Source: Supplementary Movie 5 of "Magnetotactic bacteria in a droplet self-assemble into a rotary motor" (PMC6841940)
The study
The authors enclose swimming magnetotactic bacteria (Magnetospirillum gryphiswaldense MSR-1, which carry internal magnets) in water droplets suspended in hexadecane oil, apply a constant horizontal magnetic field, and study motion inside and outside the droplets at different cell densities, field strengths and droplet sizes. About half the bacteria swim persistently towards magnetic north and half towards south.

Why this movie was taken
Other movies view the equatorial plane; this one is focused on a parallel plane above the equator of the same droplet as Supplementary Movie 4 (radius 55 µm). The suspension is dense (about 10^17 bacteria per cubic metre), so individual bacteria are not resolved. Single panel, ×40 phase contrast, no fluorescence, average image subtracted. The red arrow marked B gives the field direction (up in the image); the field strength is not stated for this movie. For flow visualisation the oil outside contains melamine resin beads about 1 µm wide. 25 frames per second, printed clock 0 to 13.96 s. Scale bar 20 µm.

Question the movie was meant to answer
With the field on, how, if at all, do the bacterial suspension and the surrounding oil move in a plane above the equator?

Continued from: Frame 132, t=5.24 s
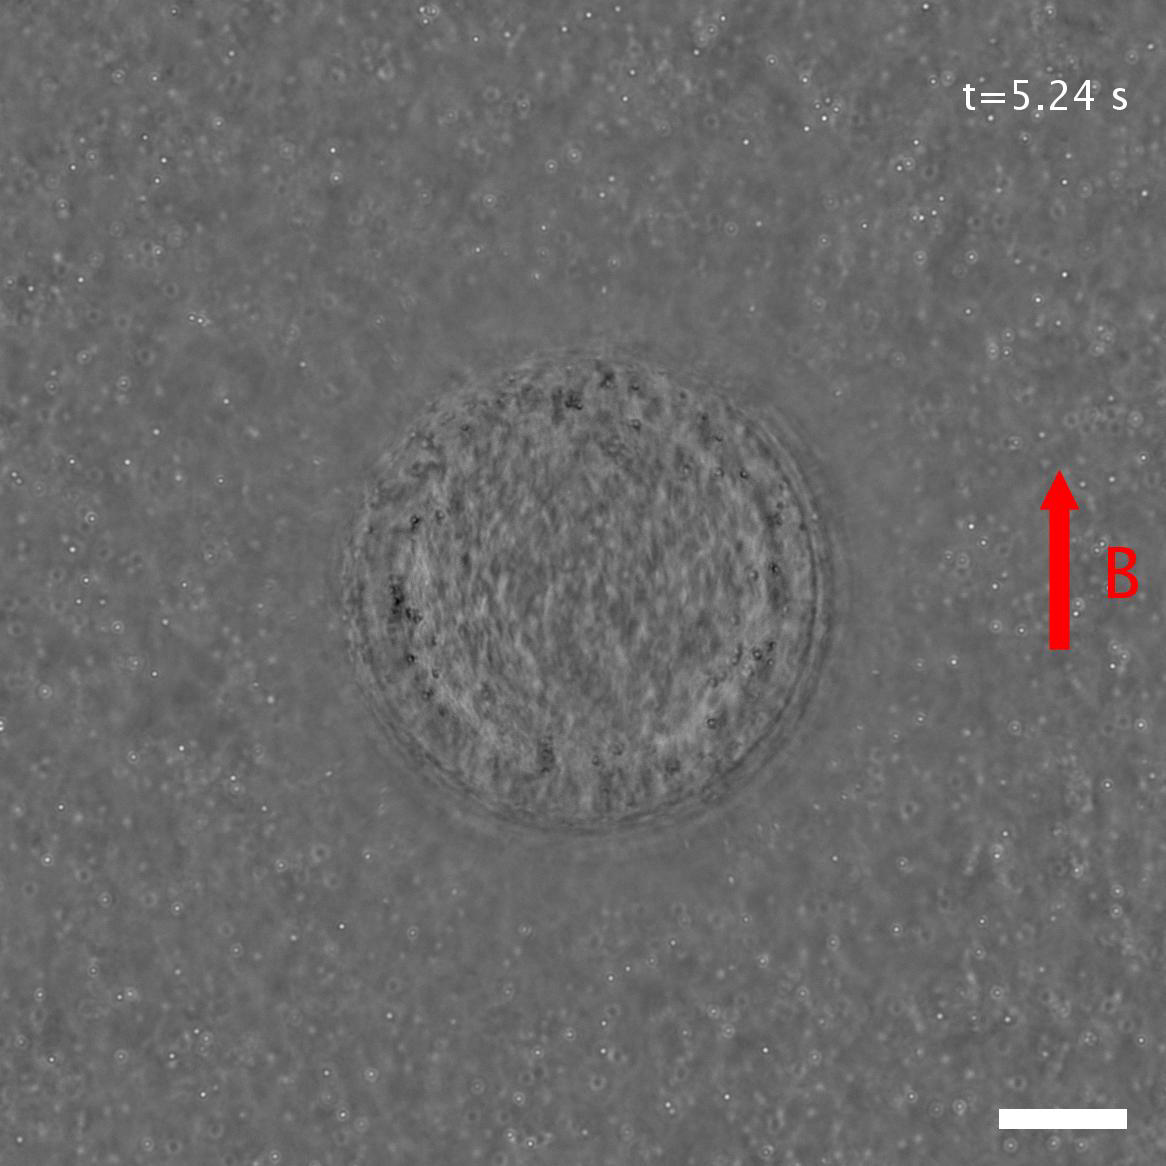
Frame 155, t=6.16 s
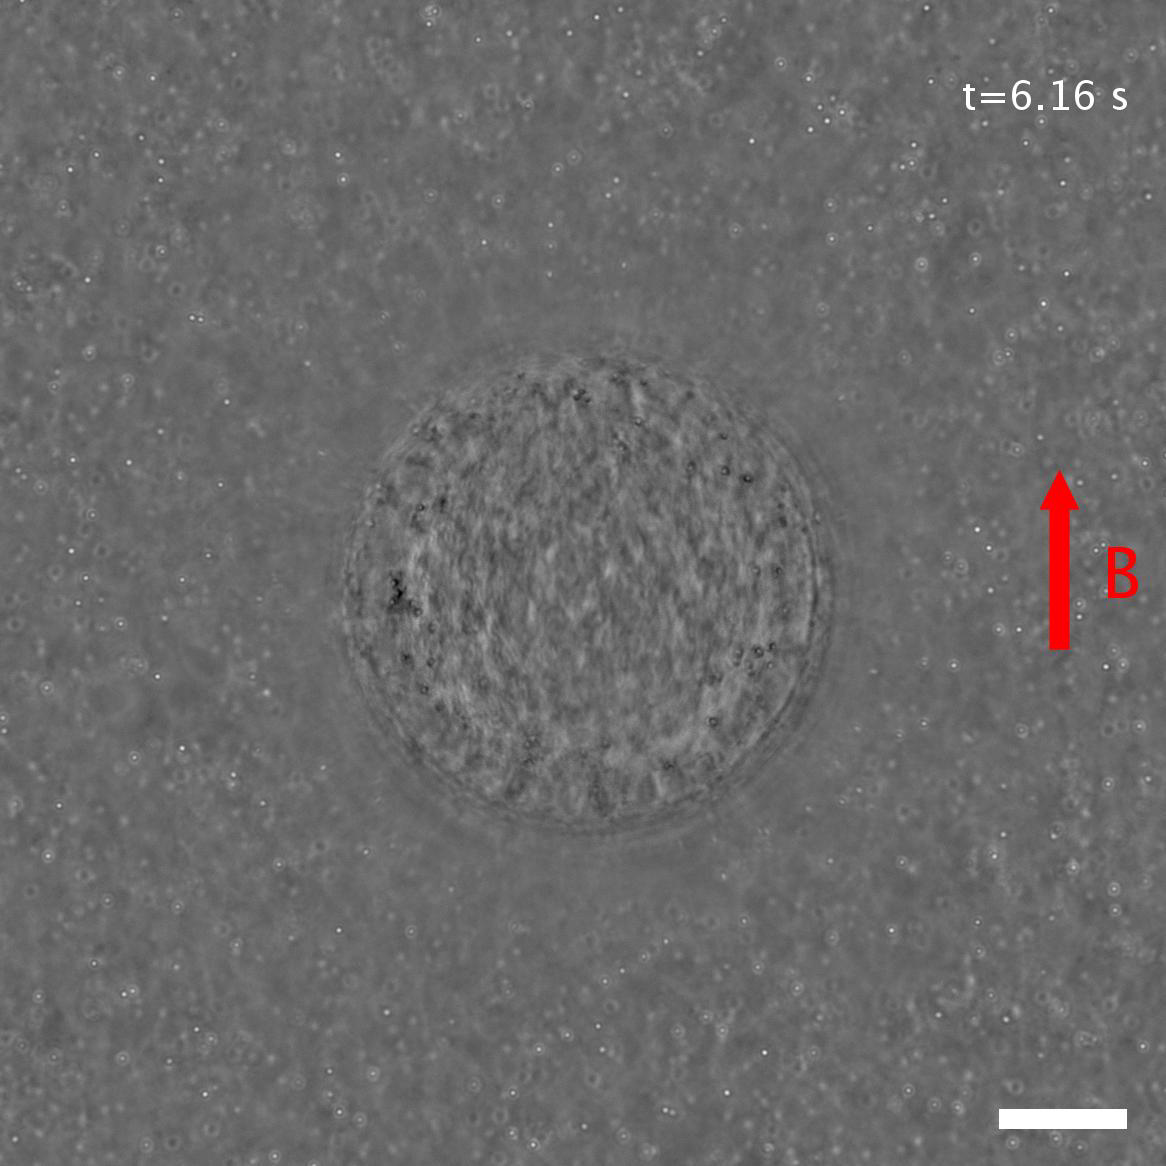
The bacterial suspension keeps the boundary and nearby oil turning clockwise, with no burst or pause. At this small scale viscosity would stop the flow within milliseconds if the drive ceased, so swimmers must be powering it continuously.

Western rim specks climb about 2 µm north in 0.92 s and the dark clump there about 1.5 µm. A southern clump moves roughly 2 µm west and over 1 µm north, following the wall toward the western flank. Northern specks go just over 1 µm east, and northeastern ones move up to 1 µm east, one of them also edging south. Most eastern specks still barely move, so the uneven circulation persists. In the oil, beads beyond the northern end shift about 1 µm east, while beads to the south creep west by about half a micron.

The core's grain keeps drifting clockwise at about 0.1 radians per second, so bacteria deep in the section and tracers at the wall share one sense of rotation, with no sign of a counter-rotating layer between them. The grain remains mostly field-aligned, as expected if magnetic torque limits how far flow or wall contact can turn the cells. No consistent tilt can be read, so the wall-tilt mechanism remains untested.

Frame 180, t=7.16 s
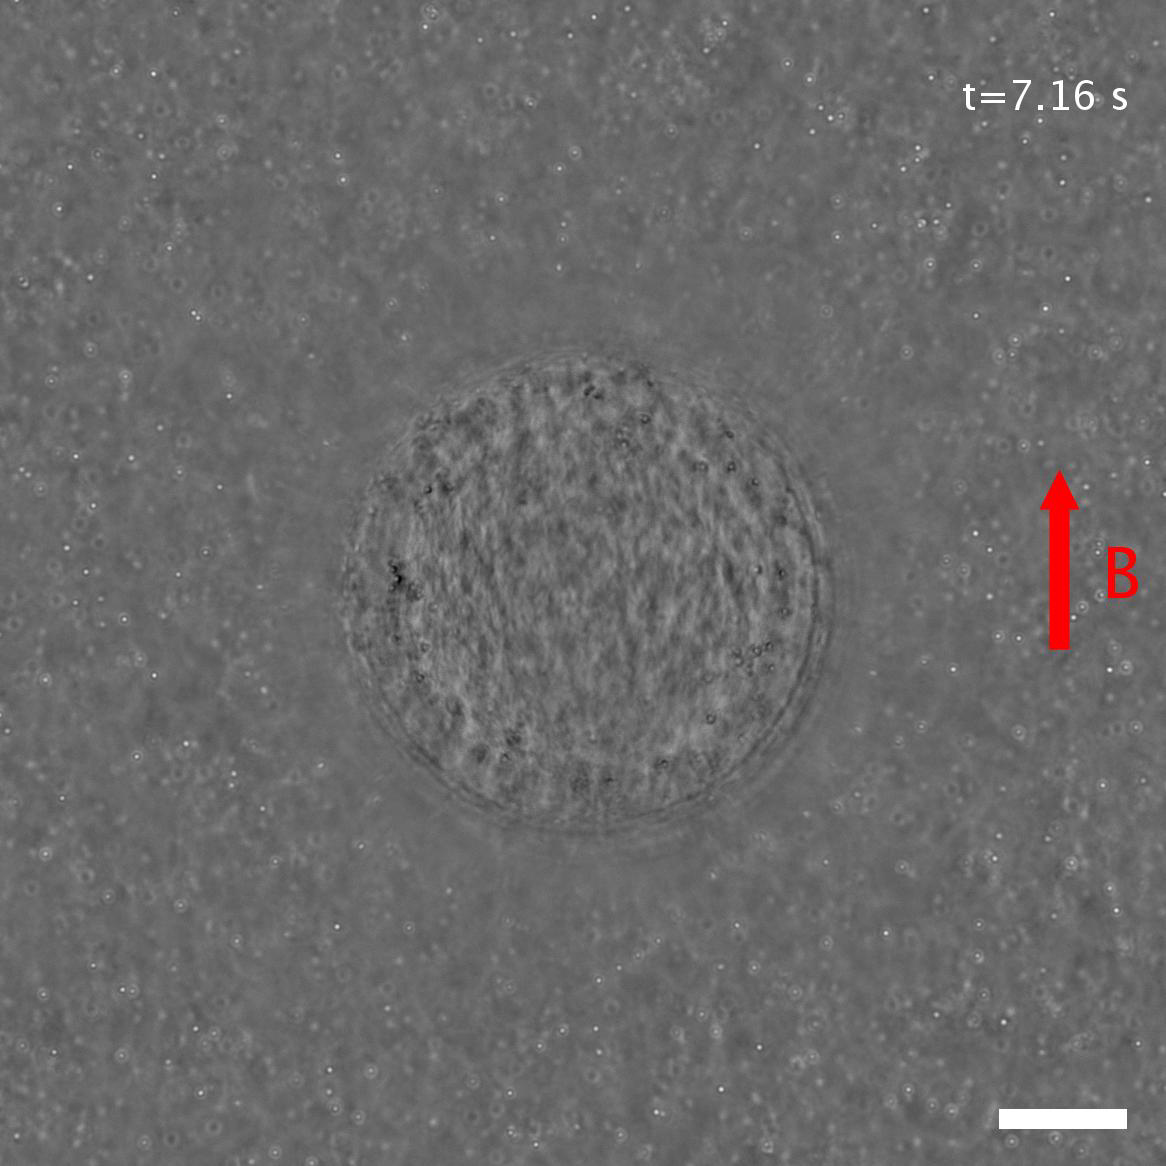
The suspension continues to drive a clockwise circulation along the boundary, fastest in the west and south-west and almost stalled in the east. In 1 s, western specks move about 2–3 µm north, those above the dark clump also bending east, while a southern clump moves about 3 µm west. Northern and northeastern specks go 1–1.6 µm east, but the southeastern group shifts less than half a micron. Several oil beads west of the droplet drift about 1 µm north and some to the east nearly 1 µm south, so the oil keeps turning on both sides even though eastern specks lag.

Neither a round droplet nor a straight field obviously favours clockwise. One possible source of handedness is the cells' helical flagella and counter-rotating bodies, which could make swimmers pressed against the interface veer consistently, though this movie cannot test that.

The grain stays mostly field-aligned. On the eastern flank some streaks seem to bow along the wall, too briefly to establish a stable tilt.

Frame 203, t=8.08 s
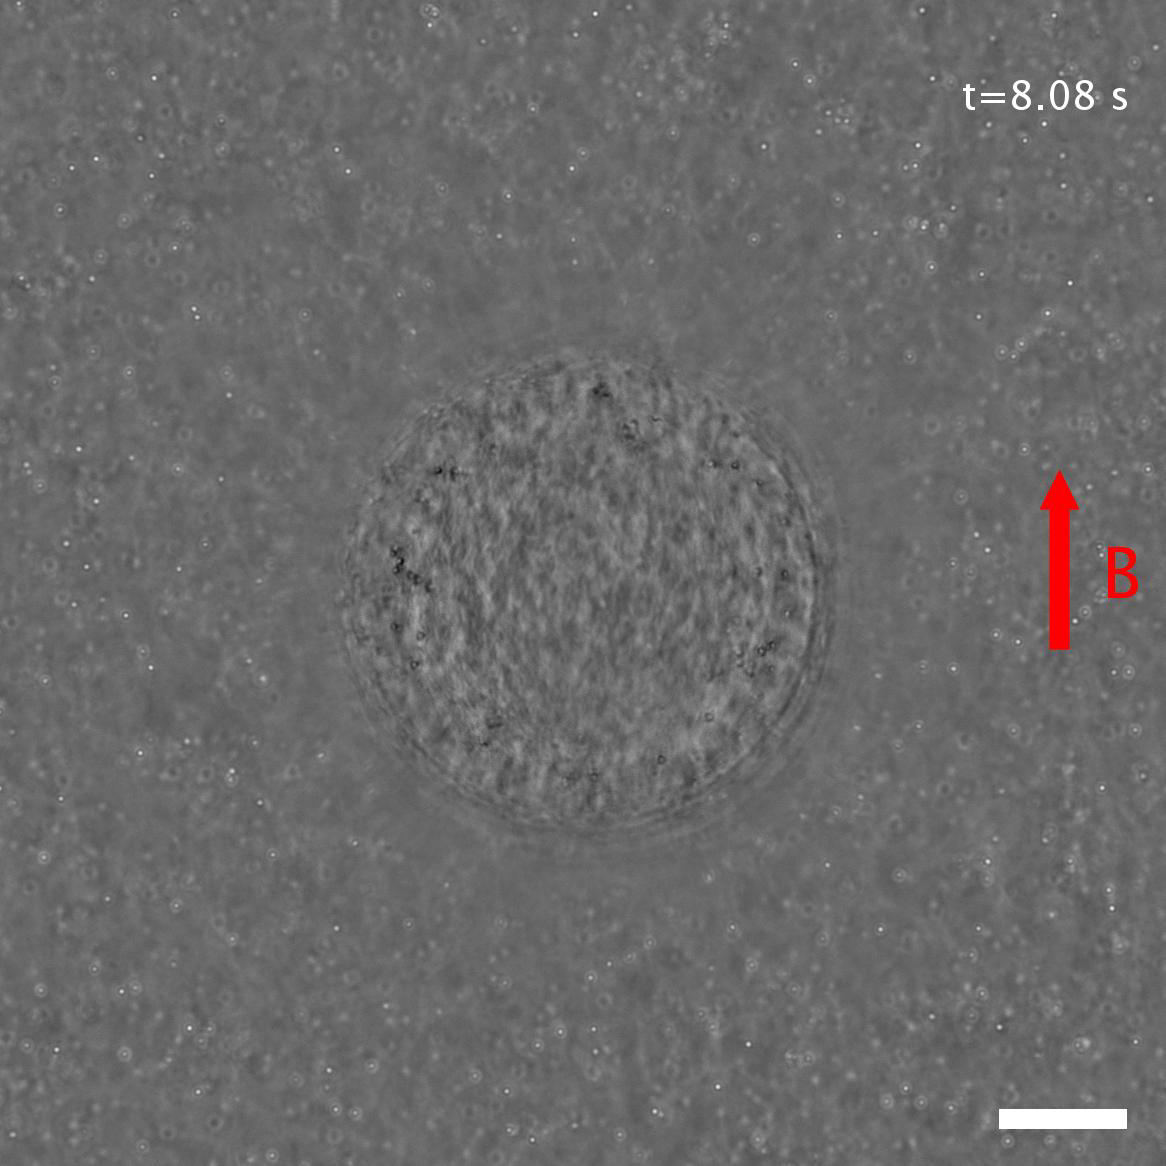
The suspension sustains the clockwise circulation along this off-equatorial section, so the collective rotation reaches above the equatorial plane. In 0.92 s, southwestern clumps travel 3–4 µm north-west along the wall, southern specks about 2 µm west, and northern and northeastern ones about 1–2 µm east. The western clump climbs almost 2 µm and loosens into a short oblique chain, perhaps sheared by uneven flow. Eastern and southeastern specks still shift by only about half a micron, so the tracers do not behave like a single rigid shell.

The oil continues to share the rotation: some beads west of the droplet move about 1 µm north, one beyond the northern end goes about 1 µm east, and some to the south creep west. Viscous drag at the interface would carry the oil the same way as the boundary, as seen.

The grain remains largely field-aligned while its pattern turns clockwise at about 0.12 radians per second, among the fastest rates so far, and drifts north at about 1.5 µm/s. The lopsided speeds therefore belong to the bacterial core as well as to the wall tracers. Unequal numbers of north- and south-swimmers in this plane could cause them, but crowding cannot be measured here.

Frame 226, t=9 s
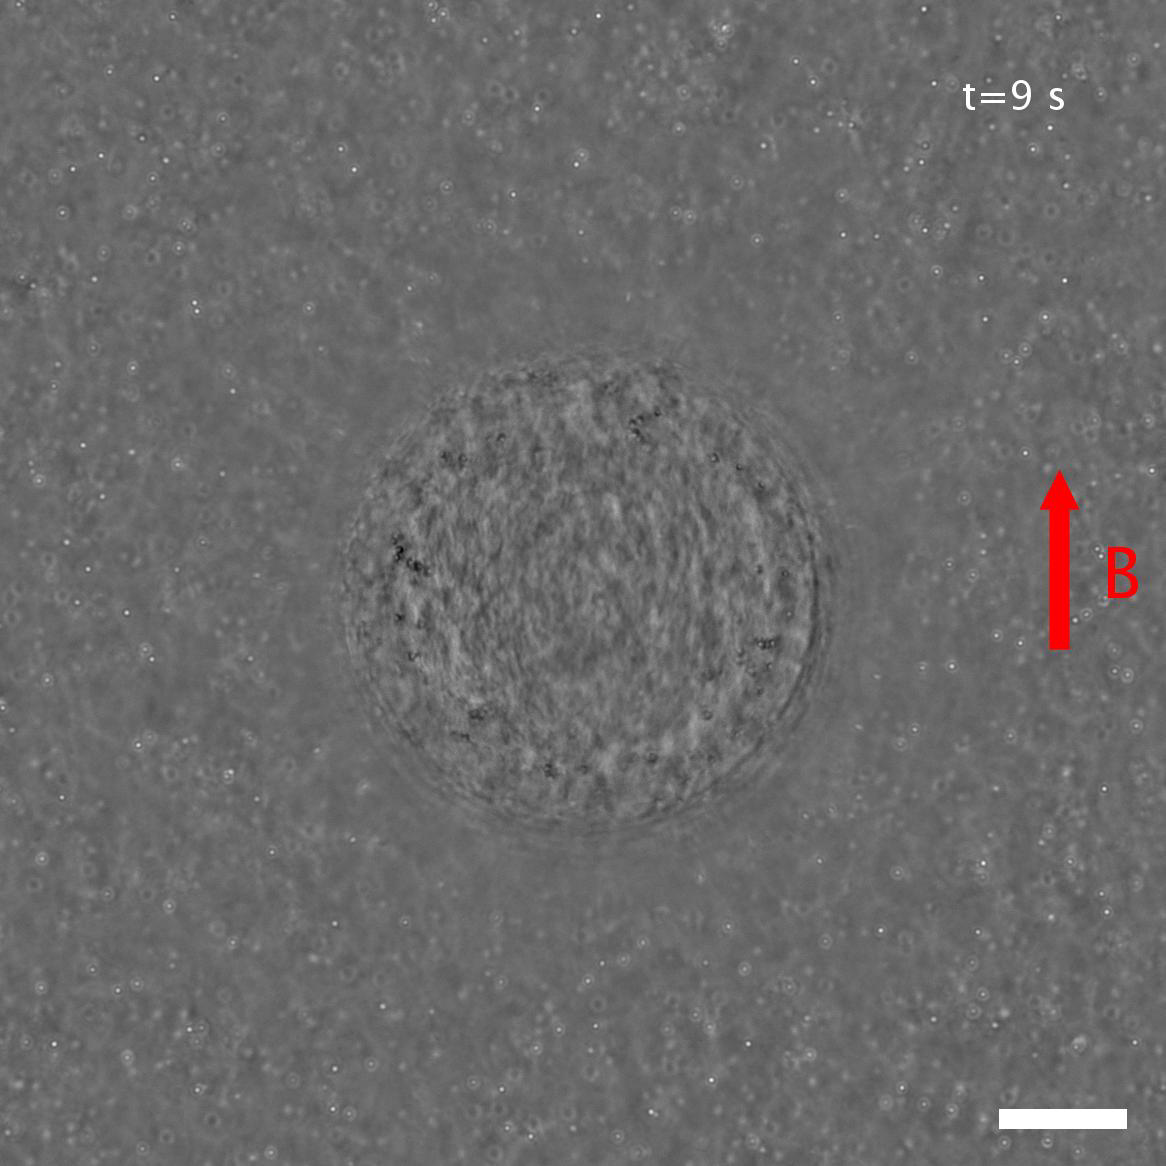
The suspension keeps turning its boundary clockwise. In 0.92 s, southwestern clumps travel about 3.5 µm north-west along the wall, southern specks 1.5–3 µm west, and northwestern specks about 2.5 µm north-east as they round the curve. Northern clumps go roughly 1–1.5 µm, while the eastern side is nearly stalled and its southeastern group edges about 1 µm north. These speeds are well below the roughly 40 µm/s reported for swimming MSR-1 (PMC9365388), which fits passive tracers carried at the interface, where hexadecane, about three times as viscous as water, adds drag. Some oil beads west of the droplet shift nearly 1 µm north and others north-west of it about 1 µm east.

The western clump shortens again as its trailing end catches up with its leading end, so my suggestion of shear stretching it looks doubtful; it may be a loose, flexible aggregate.

Faint arcs appear in the core's grain, as if cells were bowing with the circulation, but they are fleeting and may be defocus rings. The drift of the grain is a better guide: it turns clockwise at about 0.09 radians per second and also moves north at just over 1 µm/s, so the core circulates with the boundary.

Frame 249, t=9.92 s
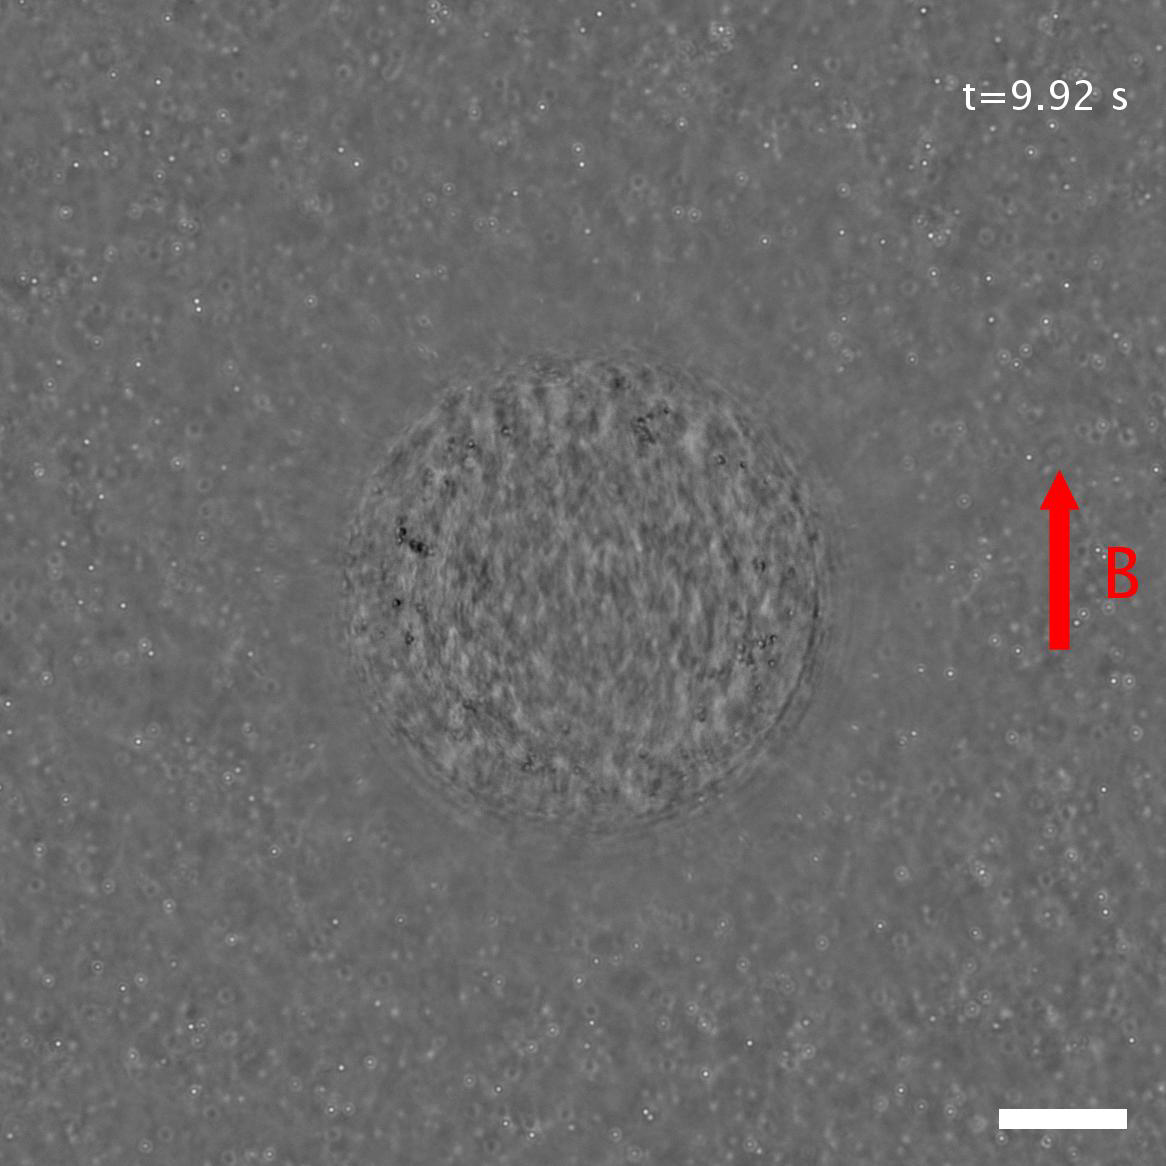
The bacterial suspension keeps driving the clockwise boundary flow at much the same pace, so the swimmers have held this state for almost 10 s. In 0.92 s, isolated western specks climb about 2.5 µm north, southwestern ones move about 2 µm north-west and a southern clump travels about 3.5 µm west. Northern specks go roughly 1 µm east, while the eastern group stays nearly in place and only loosens. The oil follows, with several beads to the west shifting north by up to 1 µm and one beyond the northern pole moving just over 1 µm east.

The western clump's end farther from the wall advances faster than its outer end, turning the clump slightly against the overall circulation. This suggests local shear, with flow slowing toward the wall, though loose linkage or a depth difference could do the same.

The core's arcs come and go between frames while the field-aligned grain persists, so they are no evidence of bowing cells.

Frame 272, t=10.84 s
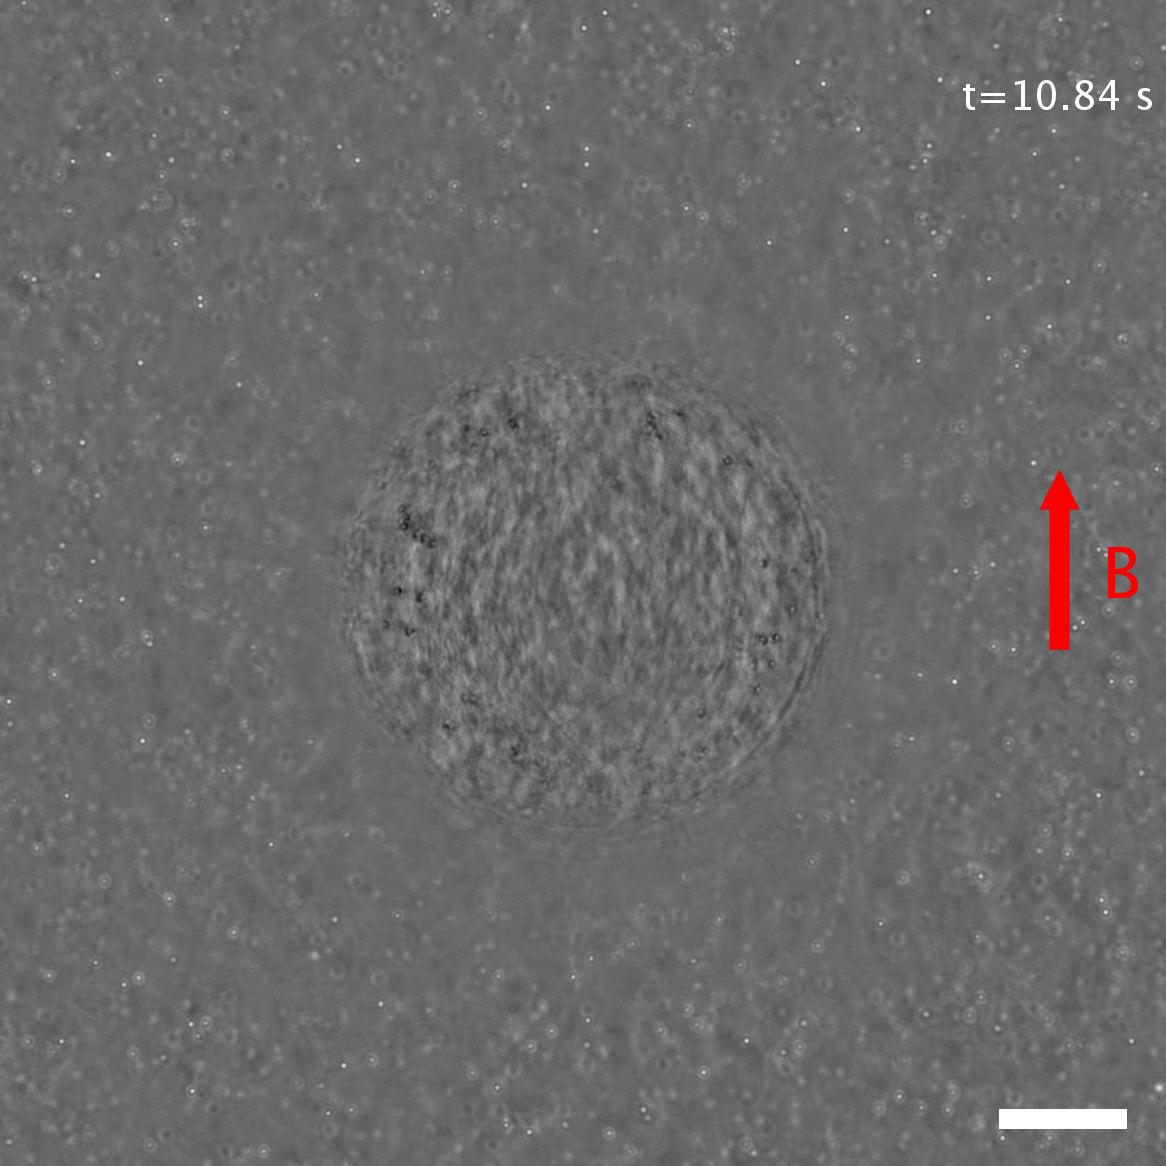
The dense suspension is still powering the same clockwise flow after nearly 11 s, so its flagellar motors evidently keep receiving energy. In other work, MSR-1 motors run on the ion gradient that respiration maintains; oxygen dissolved in the hexadecane could help sustain this crowded, low-oxygen-adapted population, though nothing here measures it.

In 0.92 s, isolated western specks move 1–2 µm north and a southern clump about 2.5 µm north-west along the wall. Northern and northeastern specks go 1–2 µm, mainly east, while the eastern group again hardly moves. The oil still turns: beads beyond the northern end drift about 1 µm east, and some to the east creep about 1 µm south.

The western clump's outer end now climbs about 2 µm, while its inner end gains only about 1 µm and shifts east, lengthening the chain. This reverses the previous difference, so the clump is a loose aggregate and a poor gauge of shear. The grain is a steadier one: on the western flank it drifts north at about 2 µm/s well inside the droplet and about 1.5 µm/s close to the rim, so the flow probably does slow toward the wall. As a whole the field-aligned core turns clockwise at about 0.08 radians per second.

